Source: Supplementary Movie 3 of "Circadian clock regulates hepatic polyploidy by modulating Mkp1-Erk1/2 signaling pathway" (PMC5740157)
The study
The authors compare livers and cultured hepatocytes from wild-type mice and mice lacking the Period clock genes, film hepatocytes dividing in culture, and test the role of Mkp1, a phosphatase that acts on MAP kinases such as Erk1/2.

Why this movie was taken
It tests the effect of extra Mkp1 in otherwise normal cells. Primary hepatocytes from wild-type mice about 3 weeks old were infected with a lentivirus carrying GFP alone (control) or Mkp1 with GFP. Grey is phase contrast; green marks infected cells. The vector is an IRES-GFP type, so green should report infection rather than where Mkp1 sits. Two clips play one after the other: first GFP alone (label "WT+Lenti-GFP"), then Mkp1 with GFP. A red dotted line outlines the followed cell in the opening frame. The methods give one image every 10 min with a 10x objective; some movie frames are repeats. No clock or scale bar is seen in the two frames checked.

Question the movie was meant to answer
How does an infected hepatocyte go through division, and does it differ between GFP alone and added Mkp1?

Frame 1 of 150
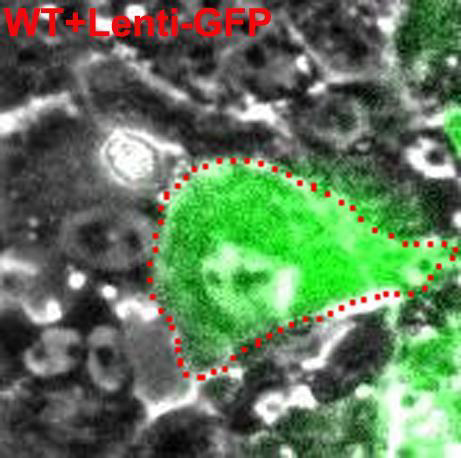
The outlined cell is a young wild-type hepatocyte in interphase, carrying the GFP-only control virus. It lies flat and spread among its neighbours, drawn out into a tapering extension on one side. Its pale oval nucleus still holds dark nucleoli, which normally disperse as a cell enters mitosis. I can make out one nucleus, but its DNA content cannot be read from phase contrast. GFP fills the cell body and reports infection and expression from the vector; several neighbours show little or no signal, so infection is patchy.

Hepatocytes can divide in two ways. After the chromosomes separate, an actomyosin ring usually cuts the cell into two daughters. In other studies, around weaning, about the age of these donors, some hepatocytes fail to complete cytokinesis and become binucleate, and a later division of such cells can yield mononucleate tetraploid daughters. MAP kinases, including Erk1/2, influence cell-cycle entry and mitotic events, and Mkp1 dephosphorylates them, so extra Mkp1 could plausibly shift the timing or outcome of division.

This clip sets the baseline: whether an infected cell rounds up, segregates its chromosomes and completes cleavage without added Mkp1. The compact, refractile body nearby could be a rounded or dying cell; one frame cannot decide.

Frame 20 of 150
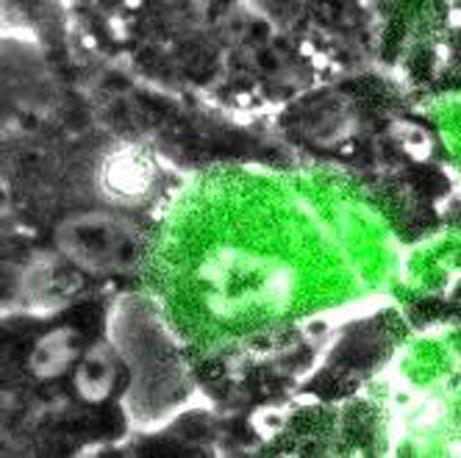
The control hepatocyte is still in interphase about 50 min after the opening image, but its edge is being remodelled. Its single visible nucleus keeps dark nucleolar material; the patches look more irregular than before, which is too little to call prophase, and the cell has not rounded up.

The tapering side now ends in a broad, rounded, GFP-filled margin, and the opposite lower corner has drawn in slightly. Little of this margin is new: dim GFP already lay beyond the outlined edge in the opening image, and the labelled area has grown only about 5%. Probably a thin lamella that was already there has thickened and filled, although an overlapping infected neighbour could look the same. A fine bright line has also appeared across the base of the taper, running from the upper edge to the lower margin; it may be a fold in the cell or the border of an overlapping one. Retraction ahead of mitosis is possible, but a filling margin argues for ordinary spreading.

The refractile body next to the cell neither splits nor flattens. That leans toward a dying cell or remnant rather than mitosis, but only weakly over so short a time.

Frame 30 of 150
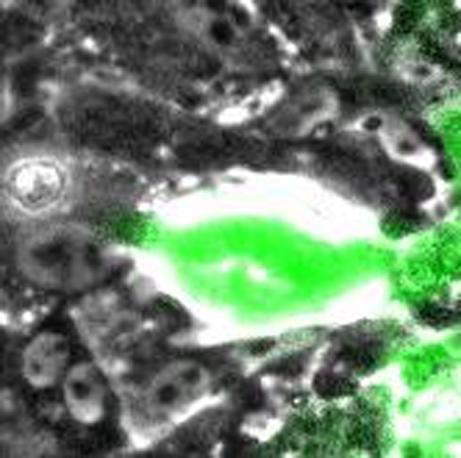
The control hepatocyte enters mitosis, most likely, after first letting go on one side. Over about an hour its tapering end loses contact with the infected neighbour and draws in, while the rest stays broad and flat. In the last flat image the nucleus is smoother and its dark nucleolar patch has shrunk, as expected when nucleoli disperse in prophase. Then the whole outline contracts within a single 10 min step to about half its area, and the intense phase halo marks a much taller cell. Its GFP brightens, probably because the cytoplasm is packed into a smaller footprint rather than because expression rose.

In other cells, mitotic rounding combines loosening of adhesions with cortical actomyosin tension and osmotic swelling. Here the cell remains spindle-shaped, drawn out toward both ends, so some attachments probably still hold. The nuclear outline blurs into irregular bright patches around a darker core, but thickness and halo could hide an intact nucleus. Detachment or early death remains possible until chromosomes separate.

The former flap retracts along with the cell, which favours its own lamella over an overlapping neighbour. The refractile body drifts away still undivided, more like a loose remnant or dying cell than a mitotic one.

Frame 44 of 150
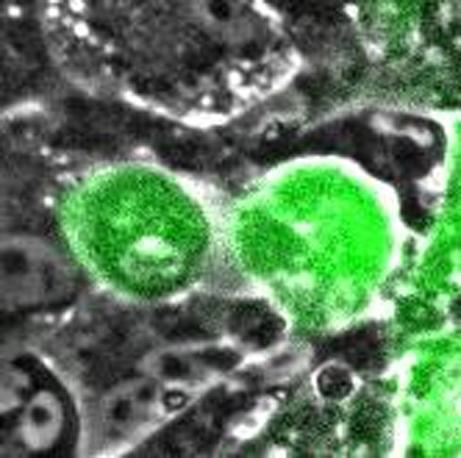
The control hepatocyte has divided into two bodies, so the contraction seen earlier was mitotic rounding rather than detachment or death. Furrowing was the fast phase: a waist cut the cell between its two ends soon after rounding, probably driven by an actomyosin ring placed by the anaphase spindle. The chromosomes themselves were never resolved.

Small GFP-filled lobes bulged beside the closing furrow and were then withdrawn, probably blebs relieving cortical pressure. A thin strand, likely the midbody bridge, then joined the daughters. It is no longer distinct, but abscission is unproven because a fine bridge could be hidden.

The daughters now relax more slowly, losing halo and some GFP intensity as they probably flatten and re-adhere. The left one shows a textured oval that may be a re-forming nucleus; nuclear number in the right one is unclear. Its stronger GFP could reflect thickness or overlap with infected neighbours, so it does not show unequal inheritance. Cleavage without regression argues against binucleation here so far.

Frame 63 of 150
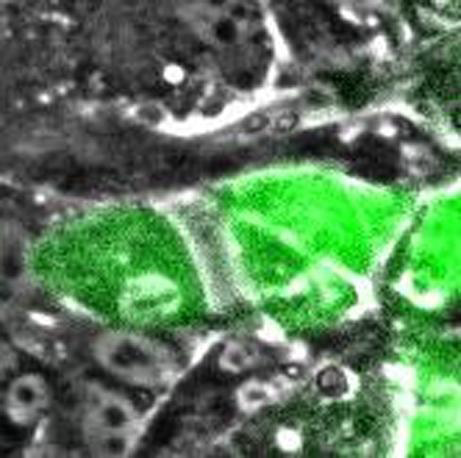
The control daughters are leaving mitosis and returning to interphase, with no sign of cleavage regression. Both gradually lose their rounded shape: the left one spreads into a tapered, angular cell, as expected when cortical tension falls and adhesions rebuild. Its textured oval sharpens into a single pale nucleus with dark, probably nucleolar, material, indicating that the envelope and nucleoli have re-formed.

In the right body, a similar oval emerges in the dimmer lower part, then becomes harder to trace. A bright line separates this part from a more strongly GFP-positive region, which stretches toward the infected neighbours. Because the dimmer part matches the left daughter's GFP, the sister may be overlapped by another infected cell, though a fold or thickness difference remains possible.

A GFP-poor strip persists between the daughters, supporting completed separation without proving abscission. The likely outcome is two mononucleate cells; the right nuclear count is less secure, and ploidy remains unknown.

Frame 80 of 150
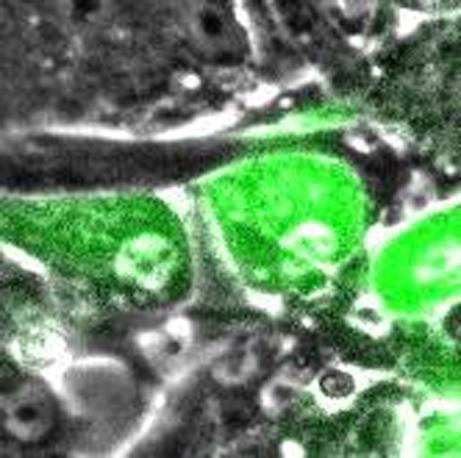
The left control daughter keeps spreading as an interphase cell: it holds one rounded nucleus with dark, probably nucleolar, material while its far end extends. After briefly drawing in, this end advances along the elongated neighbour above until it reaches the limit of the view, making the cell a long wedge, probably through actin-driven protrusion and new adhesions. The nucleus barely moves meanwhile, so this is one-sided spreading rather than clear migration. The late patchiness of the nucleus is too slight to suggest another mitosis.

The right body instead withdraws its pointed corner and rounds its outline. A pale nucleus becomes clearer near the internal bright line, with a second pale patch beneath it. This could be one nucleus in the sister and one in an overlapping, strongly infected cell, or a single nucleus crossed by a fold; a binucleate sister is not excluded. The bright line fades late without resolving this.

The GFP-poor strip still separates the daughters nearly 5 h after rounding, reckoned five hours from one image every 10 min, so cleavage holds and no junction has widened across it. Below the left daughter, a granular, refractile body arrives and a smooth bulge appears, possibly from a dying cell.

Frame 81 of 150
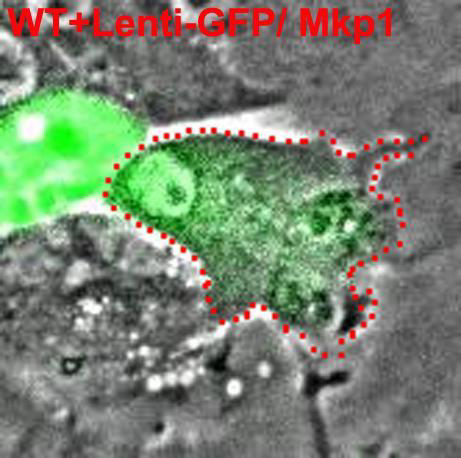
The movie now cuts to a different hepatocyte, this one carrying Mkp1 with GFP, so nothing here continues from the control daughters. The control clip ended with its daughters still separate.

The new cell is in interphase: it lies flat and holds one distinct pale, oval nucleus with a dark, probably nucleolar, body. The nucleus sits off-centre in the narrow end, against a strongly infected neighbour. The opposite end fans out into uneven lobes and a thin process, probably adhesive protrusions or retraction fibres. Dark granular patches there are probably clustered organelles or vesicles; a second nucleus hidden among them seems unlikely but is not excluded, and ploidy is unknown.

GFP is modest here compared with the neighbour. It shows that the vector is expressed, but not how much Mkp1 is made or whether Erk1/2 activity has fallen. Starting with one visible nucleus makes the test clear: two separate daughters, or one binucleate cell.

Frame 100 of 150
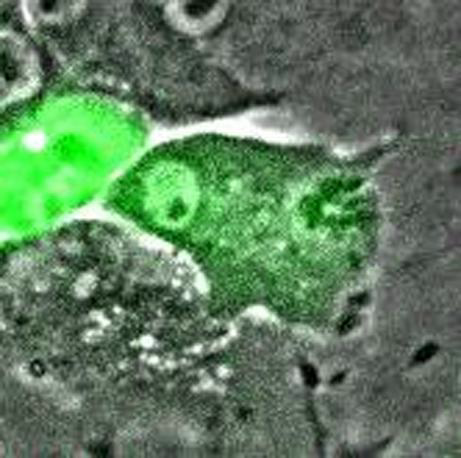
The Mkp1-expressing hepatocyte is still in interphase, reorganising its interior and free edge without entering mitosis. All of this change takes about 50 min, because the opening image is held. Its single distinct nucleus keeps a clear border and a dark nucleolar body, and the cell stays flat. The nucleus moves slightly away from the narrow end, as cytoskeletal forces can cause.

At the opposite end, the cell fills in the recesses between its lobes, leaving a smoother, rounder margin, probably through local actin-driven spreading; the thin process persists.

The two granular patches change from one image to the next: the lower one disperses, while the upper one regroups into dark, finger-like clumps. This favours mobile organelles, perhaps mitochondria or vesicles, over a hidden nucleus. Condensed chromosomes are unlikely, since nuclei sharing a cytoplasm usually enter mitosis together and the visible nucleus remains intact.

The droplets in the adjacent weakly labelled or unlabelled cell, possibly lipid, also rearrange. GFP rises by about a third in this cell and equally in its bright neighbour, with a lift in the empty background, so this is display scaling rather than rising expression. Mkp1's effect on division remains untested here.

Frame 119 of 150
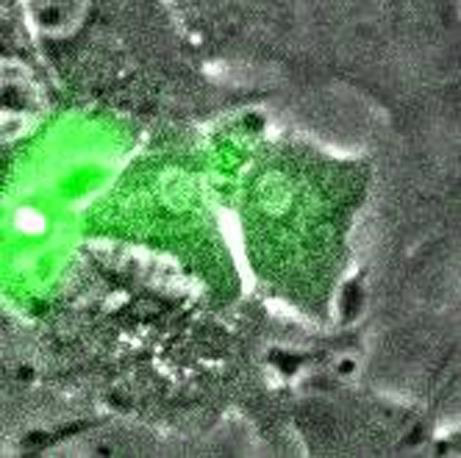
The Mkp1-expressing hepatocyte has gone through mitosis and furrowed, but the two halves are already rejoining. Before division the granular clumps disperse, supporting mobile organelles over a hidden nucleus, and the nucleolar body fades while the nuclear border is still visible. Within the next 10 min the border is lost and the free margin draws in. A mottled pale zone with a darker core appears centrally, probably the spindle region with condensed chromosomes, though segregation is not resolved.

About 50 min after the nuclear border is lost, a furrow cuts in from both margins, presumably through actomyosin contraction, and soon leaves only a narrow neck between the halves. Small pale nuclei then re-form, one on each side. Meanwhile the neck widens: its GFP is lowest just after furrowing, at about 40% of the dimmer half, and equals it by the end, within about an hour. The cleft survives only below the junction, near which a granular, GFP-positive patch gathers.

The control daughters did the opposite: the GFP between them nearly vanished soon after furrowing. Overlap or blur between closely apposed halves could add to the signal here, but the gap that opens in the bright cleft itself favours a bridge that never sealed or is regressing. Added Mkp1 has not prevented mitosis or furrowing in this cell.

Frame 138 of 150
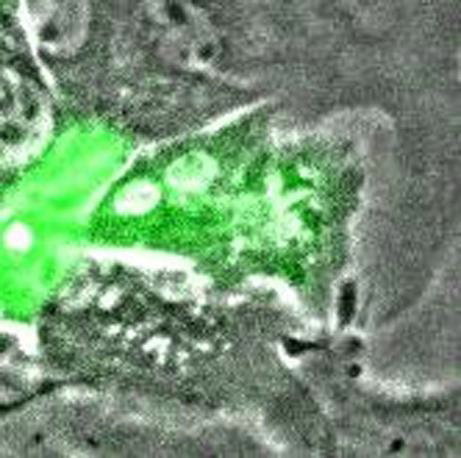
The Mkp1-expressing hepatocyte undoes its cleavage and becomes binucleate. The cleft collapses quickly, losing about two thirds of its length in roughly 50 min from the already joined upper side, and then holds as a small notch at the lower margin. GFP-filled cytoplasm is now continuous across the former division plane. Granular material gathers around the nucleus on the free side and partly hides it; that nucleus then crosses the plane and settles beside its sister near the strongly infected neighbour, while the granules shift the opposite way. This traffic argues for shared cytoplasm rather than overlapping daughters. The nuclei then stay paired, separate and unfused, in one spreading cell.

Nuclear division and furrowing therefore worked, but the ingressed furrow was not held through abscission, perhaps because its actomyosin or midbody anchorage was weak. Human hepatocyte organoids make binucleate cells in this way, furrowing normally and then losing membrane anchorage to the midbody (PMC11090133). It differs from the failure described in rodent livers after weaning, where the contractile ring never forms (PMC3485502).

Reduced Erk1/2 signalling could contribute, but so could reduced p38, another Mkp1 target (PMC4884638) whose loss raises hepatocyte binucleation in mice (PMC5293263). Neither is measured here, and one cell per condition cannot establish that Mkp1 caused it.

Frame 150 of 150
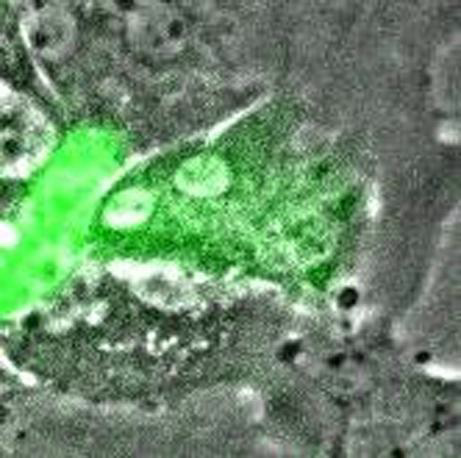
The Mkp1-expressing hepatocyte stays binucleate to the end of the clip as it settles into interphase. Its last notch on the lower margin flattens, GFP remains continuous across the former division plane, and no new cleft forms. A short bright seam shows for a while just above the lower margin, near where the cleft had been, and then fades; it may be a last membrane fold. The two nuclei enlarge by roughly 10–20% without clearly changing shape, as expected while nuclei re-import protein and decondense chromatin after mitosis. They drift about a third further apart, centre to centre, but stay unfused in one cytoplasm, with nothing to suggest a delayed abscission.

Toward the free edge, the coarse granular clumps break up into a finer texture late in the interval, probably as organelles redistribute along rebuilt microtubules in a flattening cell.

The two clips therefore differ after furrowing: the control daughters stayed apart, while this cell merged back. That fits extra Mkp1 weakening late cytokinesis, perhaps through lower Erk1/2 or p38 activity, but neither was measured here. If the mother was diploid, the cell now holds two diploid nuclei; its ploidy, and how often this happens, need DNA measurements and counts of many divisions.

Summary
Hepatocyte division has separable steps: the nucleus disassembles, chromosomes segregate, a furrow (probably actomyosin-driven) constricts the cell, and the intercellular bridge must then stay closed until abscission. The GFP-only control was a flat interphase cell with one visible nucleus (frames 1–27). It contracted to about half its area at frame 28, showed a waist at frame 31 and was two bodies by frame 33. The daughters re-spread and stayed apart through frame 80; a nucleus re-formed clearly in the left one, while overlap or a fold obscured the right one.

The Mkp1-expressing cell was in interphase from frame 81 to frame 107. It lost its nuclear border at frame 108 and furrowed at frame 113, about 50 min later. The neck between the halves was narrowest at frames 114–115 and had widened again by frames 117–119, just as two small nuclei re-formed. The cleft collapsed to a notch by frame 124, and one nucleus had crossed the former division plane by about frame 130. At frame 150 two unfused nuclei shared one cytoplasm.

Only the two opening images are held (frames 1–15 and 81–95); every other frame is new. At the stated 10 min per image the clips cover about 11 h and 9 h.

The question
The movie answers partly. In these two cells the outcome differs clearly: the control's cleavage holds for nearly 5 h after rounding (frames 33–80), whereas the Mkp1 cell furrows, begins to rejoin within about half an hour and becomes binucleate (frames 113–150). Both enter mitosis and furrow, so the visible difference lies in late cytokinesis, as in the abscission failure shown in Supplementary Movie 1. This fits Mkp1 promoting binucleation, perhaps through lower Erk1/2 activity, but neither Mkp1 level nor Erk1/2 activity is shown. Mkp1 also inactivates p38 (PMC4884638), and loss of p38α raises hepatocyte binucleation in mice (PMC5293263), so Erk1/2 is not the only route. Hepatocytes fail cytokinesis naturally after weaning (PMC3485502), so one cell per condition cannot establish cause or frequency. Ploidy is not measured, the control's right-hand nuclear count is uncertain, and abscission is never directly seen.

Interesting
First, the Mkp1 cell's neck widens while its nuclei are re-forming, and merging spreads from that side (frames 116–124). The bridge may have been unstable or never sealed there. I am confident of the order, not the mechanism. In human hepatocyte organoids, regressing furrows detach from the midbody and lose anillin from the membrane (PMC11090133). Live imaging of anillin, a midbody marker and a membrane marker would test whether the same happens here.

Second, one nucleus crosses the old division plane to pair with its sister while granular material moves toward the free edge (frames 122–132); the pair later drifts apart somewhat. Shared microtubules may gather the nuclei, though cell spreading could also carry them. The movement is clear, its cause a guess. Tubulin imaging with brief nocodazole or dynein inhibition after regression would help.

Third, failure need not follow from daughters staying close. A broad gap separates the control daughters and the Mkp1 halves stay apposed, which suggests that weak traction favours regression. But in the abscission failure of Supplementary Movie 1 the daughters move well apart, joined by a thin bridge for about 26 images, and still merge into one binucleate cell. Early and late regression may have different causes. Confidence is low with one example of each; timing bridge width across many divisions, with and without Mkp1, would show whether there are two classes.

